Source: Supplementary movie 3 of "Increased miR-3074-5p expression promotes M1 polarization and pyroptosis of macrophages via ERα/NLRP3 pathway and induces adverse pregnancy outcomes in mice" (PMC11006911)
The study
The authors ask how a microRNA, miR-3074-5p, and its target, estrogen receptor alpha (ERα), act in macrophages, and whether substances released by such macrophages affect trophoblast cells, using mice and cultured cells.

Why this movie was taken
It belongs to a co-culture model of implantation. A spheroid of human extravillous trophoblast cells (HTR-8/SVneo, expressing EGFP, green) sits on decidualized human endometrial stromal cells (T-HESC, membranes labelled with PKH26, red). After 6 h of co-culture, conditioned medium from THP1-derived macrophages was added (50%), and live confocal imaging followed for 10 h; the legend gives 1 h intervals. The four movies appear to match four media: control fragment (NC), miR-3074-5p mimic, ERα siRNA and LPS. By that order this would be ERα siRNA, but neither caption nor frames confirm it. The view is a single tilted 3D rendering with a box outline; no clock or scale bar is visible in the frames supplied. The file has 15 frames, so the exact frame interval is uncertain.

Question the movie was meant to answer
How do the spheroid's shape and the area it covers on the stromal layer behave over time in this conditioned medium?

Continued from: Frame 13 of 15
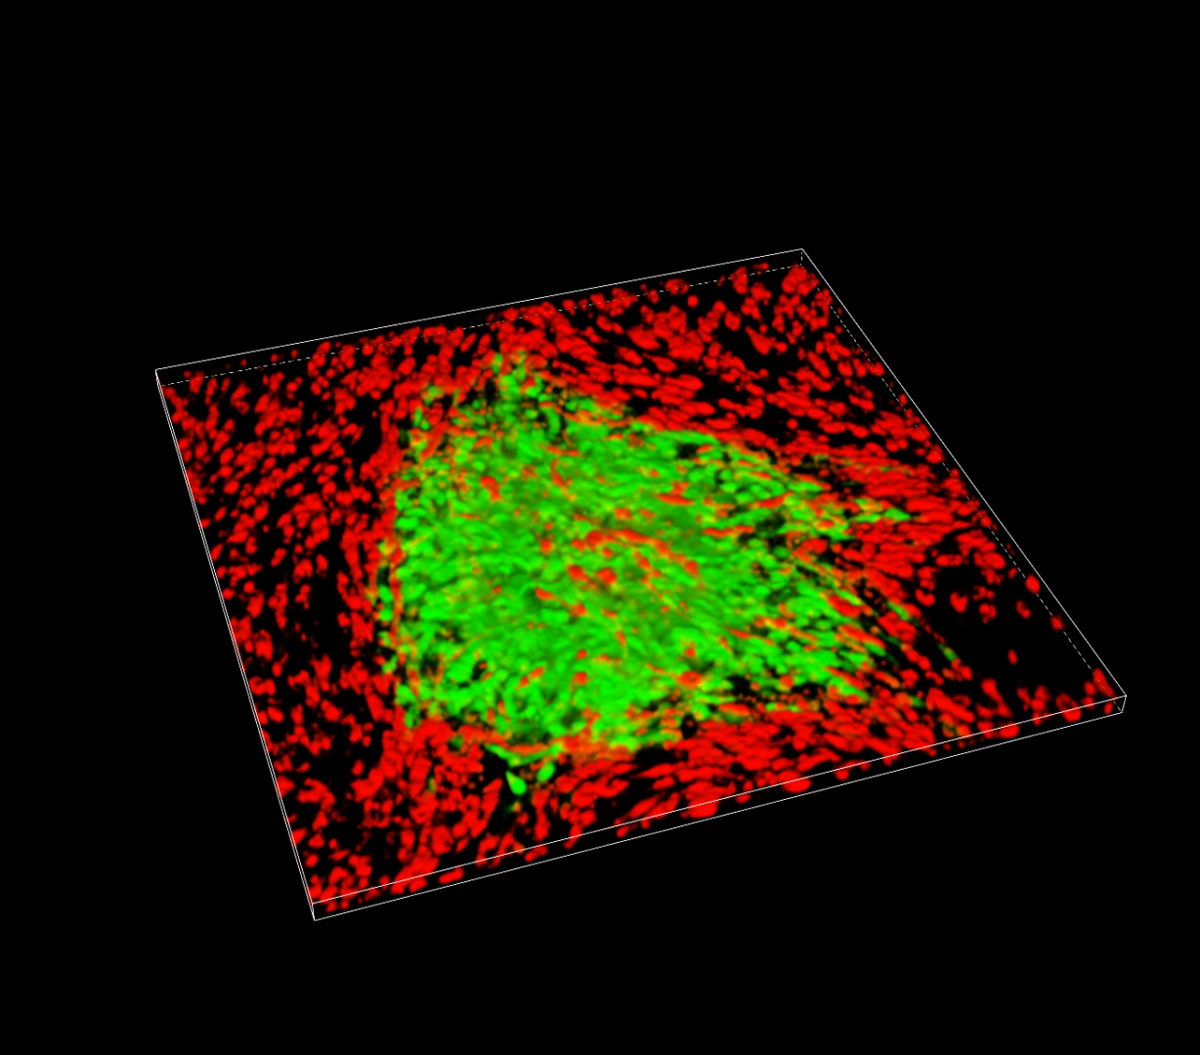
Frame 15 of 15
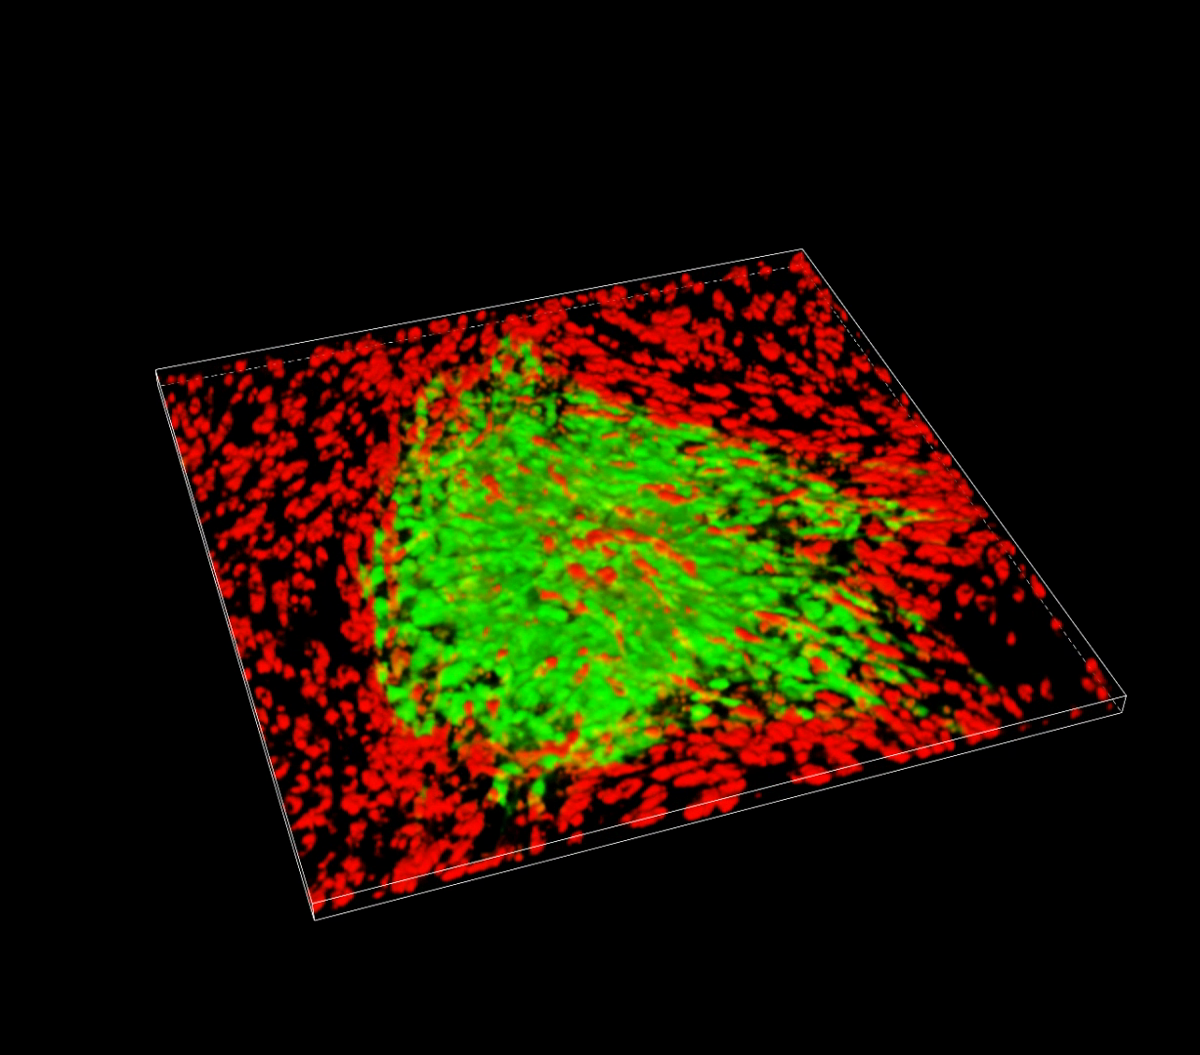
The trophoblast sheet ends the movie still expanding, with a broad core and an irregular, partly dispersed rim; it now covers roughly a third of the imaged field, about 2.1 times its starting area. On the leading flank, slender trophoblasts and interleaved PKH26-labelled stromal cells move outward together, and the lone EGFP cell creeps farther along the edge of the cell-poor zone. The clearest change is loosening: gaps widen sharply between the side chain and the sheet. The chain's bright cells gain little ground, but a thin strand of mixed EGFP and PKH26 signal stretches ahead of them among aligned stromal cells, perhaps a drawn-out process or a trophoblast overlying a stromal cell. Polarised migration along stromal tracks probably accounts for the outward movement, although stromal traction could contribute. The dim EGFP cell no longer moves.

At the near corner, the sheet edge has closed up behind the two protruding cells, which now look narrower; my suggestion of weakened adhesion there now looks less likely. The far-corner cluster reaches outward with wider gaps behind it. On the opposite flank the row of EGFP cells outside the stromal band has lengthened, leaving the band as a streak within the sheet, so it slows but does not stop spreading.

Trophoblasts thus remain motile throughout in this medium. Spheroids in the three companion movies enlarge by a similar factor, so with one spheroid per medium there is no visible sign that this medium promotes or slows spreading.

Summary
Extravillous trophoblasts spread by pulling outward on a substrate while staying linked to neighbours, and the stromal cells around them move and align, probably shaping where they can go. If the 15 frames span the stated 10 h evenly (about 0.7 h each, uncertain; at the stated 1 h intervals they would span 14 h), the EGFP trophoblasts began as a compact, already flattened sheet with one short side chain (frame 1). By frame 5 (about 3 h) the sheet had widened fairly evenly on all sides, gaps had opened inside the rim facing the stromal bundles, and stromal cells had fanned away from it. By frame 9 (about 6 h) slender trophoblasts projected between stromal cells there, many rim gaps had filled, and the opposite border had stalled behind a stromal band. From frame 11 to frame 15 (about 7–10 h) advance concentrated at the corners, the side chain loosened from the sheet as gaps widened behind it, and a row of EGFP cells passed outside the stromal band. The core stayed continuous and in place, and outward movement of EGFP cells rose toward the edge, so the sheet was stretching. Traction, looser junctions and stromal guidance are inferred.

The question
In this medium the covered area grew throughout without net retraction. With the tilt removed using the box outline (assuming a square field), it rose from about 15% to 33% of the field, 2.1-fold, at a nearly steady rate. The outline changed from compact and rounded (frame 1) to broader (frame 5), then angular with a frayed leading flank (frames 9 and 11), and finally irregular with drawn-out corners and gaps (frame 15). Expansion was strongest at two corners, where the leading flank meets the near border and at the far border, which the perspective foreshortens; each gained about 13–14% of the field width, against 6–10% elsewhere. Relative growth and shape are therefore answered; absolute area is not, because there is no scale bar. Measured the same way, the spheroids in the three companion movies grew 2.0- to 2.2-fold (the presumed control 2.2-fold) and also became angular with loosened rims. These movies thus show no clear effect of this medium on spreading, but with one spheroid each, different starting sizes and unconfirmed media, a modest effect could be missed.

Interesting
Stromal movement may help decide where trophoblasts advance. Near the leading corner, stromal cells moved outward from the first frames by about 13% of the field width in total, before slender trophoblasts projected there by frame 9; beside the opposite flank they moved outward by less than 1% and lay parallel to the border. Around the sheet, greater stromal outflow went with greater trophoblast advance. Stromal cells could lay tracks, as others have proposed [PMC3549986], tow trophoblasts, or simply be pushed. Confidence is moderate for the association, low for cause. Track both populations, then block stromal contractility alone or use micropatterned stroma.

The sheet becomes angular, with fairly straight borders between extended corners (frames 11 and 15), as do those in the companion movies, so this shape is not special to one medium. Border cells may share tension between anchored corners, or stromal bands may confine them. Confidence in the shape is high, in tension low. Cut the border or the band by laser and measure recoil, and image actomyosin.

PKH26-labelled, elongated cells persist within the sheet, clustered centrally, and bands of them are overtaken at its edge, as on the opposite flank late on. They could be stromal cells trapped beneath or mixed in, or trophoblasts that acquired dye; the overtaken band supports the first. Confidence is moderate that they are stromal. Optical sections and a genetically encoded stromal marker would distinguish these.

